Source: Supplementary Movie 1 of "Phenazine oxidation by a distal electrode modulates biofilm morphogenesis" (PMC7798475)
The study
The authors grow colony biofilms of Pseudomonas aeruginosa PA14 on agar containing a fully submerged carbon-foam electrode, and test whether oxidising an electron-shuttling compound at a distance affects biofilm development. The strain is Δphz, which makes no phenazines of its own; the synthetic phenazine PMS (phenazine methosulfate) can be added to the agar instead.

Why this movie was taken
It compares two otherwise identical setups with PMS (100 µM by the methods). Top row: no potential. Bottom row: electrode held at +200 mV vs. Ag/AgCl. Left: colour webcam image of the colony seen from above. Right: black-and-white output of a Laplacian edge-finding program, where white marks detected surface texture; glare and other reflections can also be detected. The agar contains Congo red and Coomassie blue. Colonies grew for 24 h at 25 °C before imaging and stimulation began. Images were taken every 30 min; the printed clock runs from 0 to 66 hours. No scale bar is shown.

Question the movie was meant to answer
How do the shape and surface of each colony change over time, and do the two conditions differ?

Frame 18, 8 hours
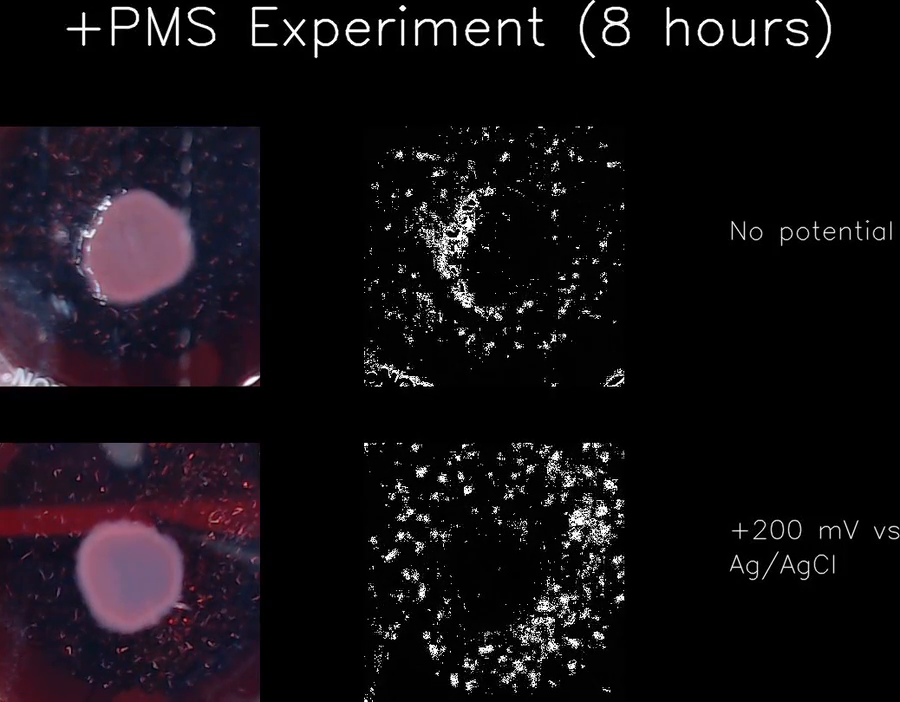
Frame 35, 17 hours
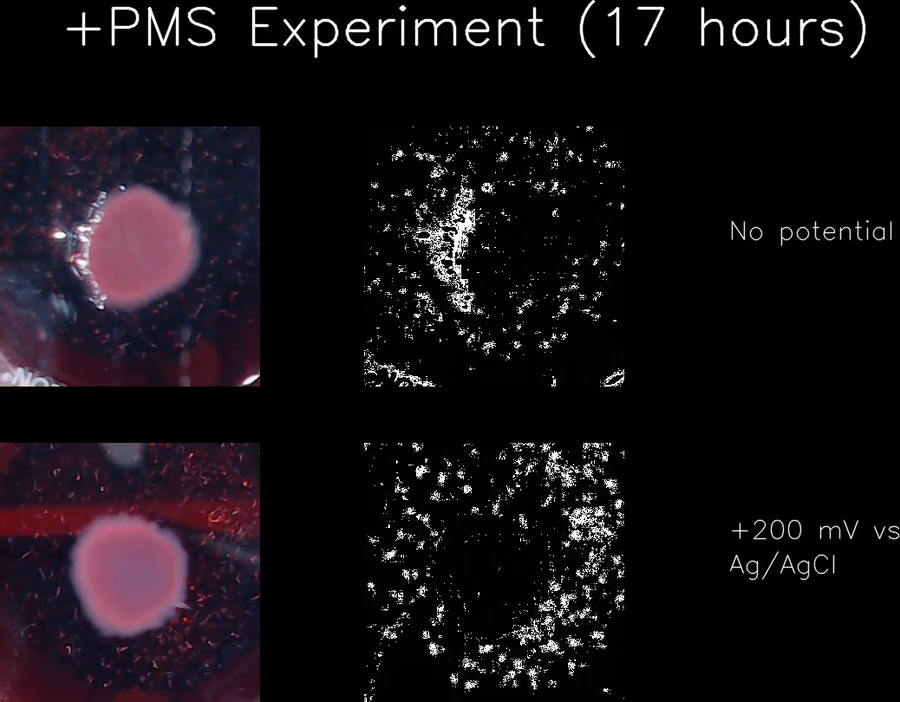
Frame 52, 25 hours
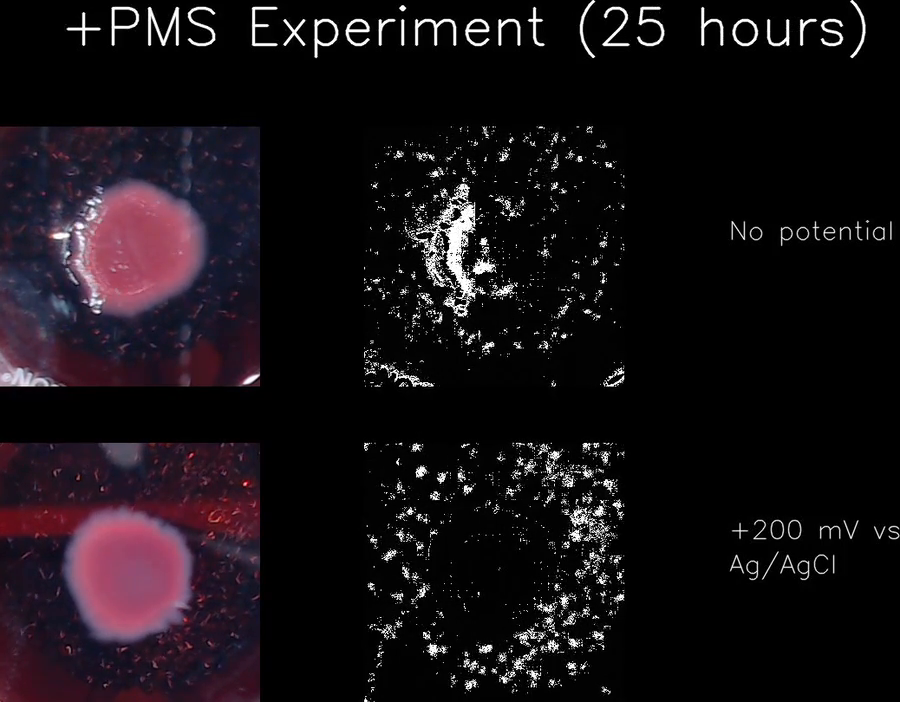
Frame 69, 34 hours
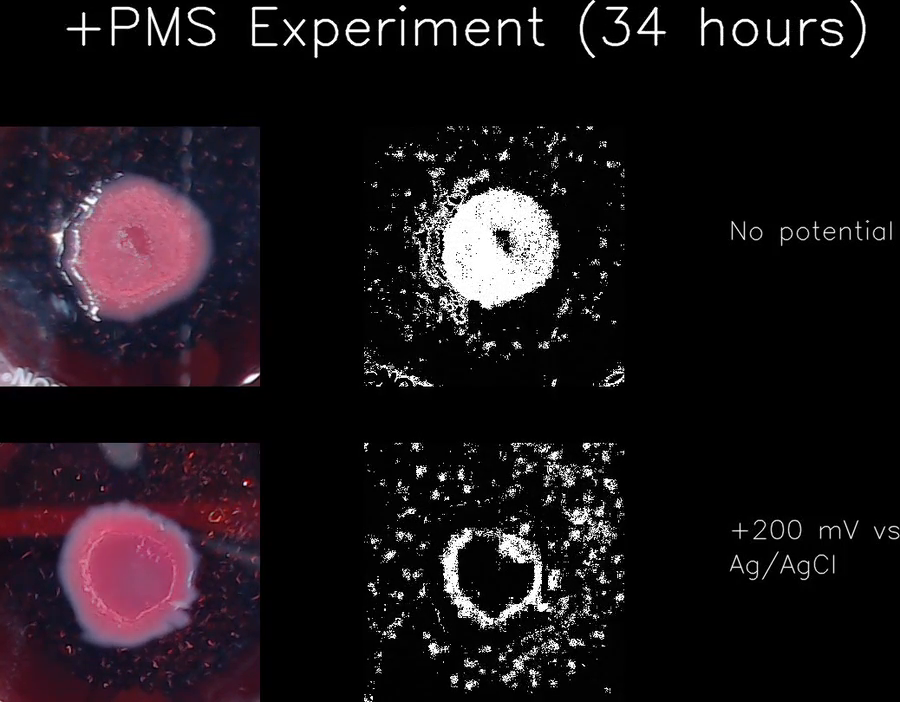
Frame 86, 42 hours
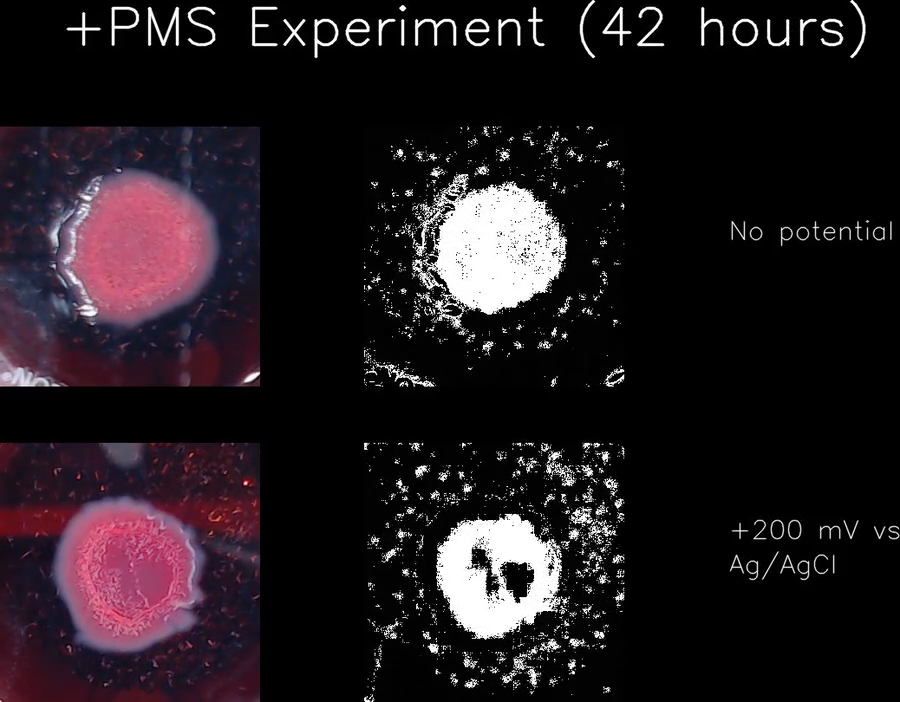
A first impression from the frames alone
Wrinkling starts about 7 hours later at +200 mV, with little difference in spread. Seen: the unpoised interior first gains texture at about 23 to 24 h and is nearly all textured by 34 to 36 h. The poised interior is still smooth at 28 h, shows first glints at about 30 h and has only a ring at 34 h. Both colonies widen by similar amounts. From other work, Δphz colonies wrinkle when short of oxidant. Inference: PMS reoxidised at the buried foam postpones that shortage without slowing colony growth much. This is the intended comparison, but there is one colony per condition.

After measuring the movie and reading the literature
Buried electrode delays biofilm wrinkling by several hours
In the one pair of colonies filmed, the colony with an added electron shuttle and a buried electrode held at +200 mV began to wrinkle roughly seven hours after its no-voltage partner while spreading almost as fast, which is the main result the paper itself reports from three such pairs.

What could not be tested comes first. The movie has one colony per condition, no second movie exists, and no current, redox state, NADH/NAD+ or thickness data are available to me. The mechanism is therefore inference.

The observation holds in 1 of 1 pair. The unpoised surface shows glints from about 23 h, then a ring closing inward; the poised surface stays smooth until about 30 h and then forms its own ring. A quarter of the interior is textured at 24.8 and 31.8 h. The unpoised colony has bright glare on its left, so I repeated the measure on the right half alone, where baseline texture is under 1%: the gap is 5.5 h at a quarter and 6.4 h at half coverage. The movie's edge panel gives 6.0 h at onset and 8.9 h at half. Ring-sector onsets separate cleanly, but core sectors overlap. About 5.5 to 9 h is the honest range.

Spread is similar, not identical. Both colonies grow about 3.2-fold and early slopes match, but over the whole movie the poised slope is 7% lower and that colony is 4 to 8% smaller, equal to 2.5 to 5.5 h of growth. In this pair alone, size could contribute to the delay; the cameras are not cross-calibrated.

The paper supplies the controls. Delay is 7 to 8 h in 3 of 3 PMS pairs and -1.5 to 2 h in 3 pairs without PMS; none of 6 pairs at other potentials shows it. No-PMS onsets vary by about 12 h between runs, so the paired design matters. Spread does not differ appreciably.

The delay therefore goes with PMS plus +200 mV. Reoxidised PMS feeding oxidant-starved cells is the best account, at 75%. Against it, PMS is already oxidised on the voltammogram below 0 V, yet -100 and +100 mV gave no delay in 3 of 3 pairs, and about 90% of PMS is lost by the end in both arms. The authors cite overpotential; other PMS-dependent chemistry is not excluded.

None of this is new. It is the paper's headline; Fig. 2A shows this same pair, matching frames 25, 61 and 97, and Supplementary Fig. 4 covers spread. A later paper, PMC10470778, cites it so. The stronger late relief and smooth patch in the poised colony are undiscussed, but rest on one colony, and ridge spacing does not support a different wrinkle form.

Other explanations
1. Run or colony variation: about 3%. For: no-PMS unpoised onsets span about 14-26 h between runs, and one -200 mV pair differs by -4.5 h. Against: 3 of 3 paired delays are 7-8 h.
2. Detector or glare artefact: about 2%. For: hand-set thresholds; left-half gaps exceed right-half gaps. Against: the glare-free right half still lags 5.5-7.4 h and the raw frames agree.
3. Poised colony smaller, or effectively younger: about 7%. For: area lag 2.5-5.5 h in this pair, a sizeable share of the glare-free gap; the mean +PMS poised area also sits slightly below unpoised in Supp. Fig. 4. Against: the lag at unpoised onset is 2.5 h, early slopes are equal, Supp. Fig. 4 error bars overlap widely, and camera scale may explain the offset. Thickness untested.
4. Other PMS-dependent chemistry at +200 mV (a PMS product, or oxygen, acid or peroxide acting with PMS): about 13%. For: the unexplained step between +100 and +200 mV and the PMS loss. Against: +200 mV without PMS has no consistent effect (0 of 3). No test here separates this from the main account.

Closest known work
PMC7798475 (source, opened, read in full): the same result, with the same colony pair, replicates, no-PMS control and areas. Nothing in the submitted finding is left as new.
PMC10470778 (opened at passages): cites the source as showing that a poised electrode delays wrinkling by relieving oxidant limitation; its own work is pyocyanin, biofilms on electrodes and anoxic survival, so it differs.
PMC4737866 (opened; no match for wrinkling or PMS): images phenazines from colonies, not an electrode-driven delay.
PMC5435749 (listing only): potential affects phenazine production and current.
The earlier Δphz and PMS work, refs 15 and 16 of the source, was not found or opened.

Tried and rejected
Mask failures in frames 46, 50, 62 and 64 were replaced by neighbours. The unpoised 5% onset was dropped as glare. Late slopes in a check were discarded because they used uncorrected masks; a check slopes are used. Colour contrast after about 30 h was not used for extent, since unpoised contrast falls while the frames still show a rough surface. Ridge spacing did not support "coarser", so that word is withdrawn. Frame differences and background contrast show no jump at either onset. The mean of first-onset measures was not taken, because they share the same frames.

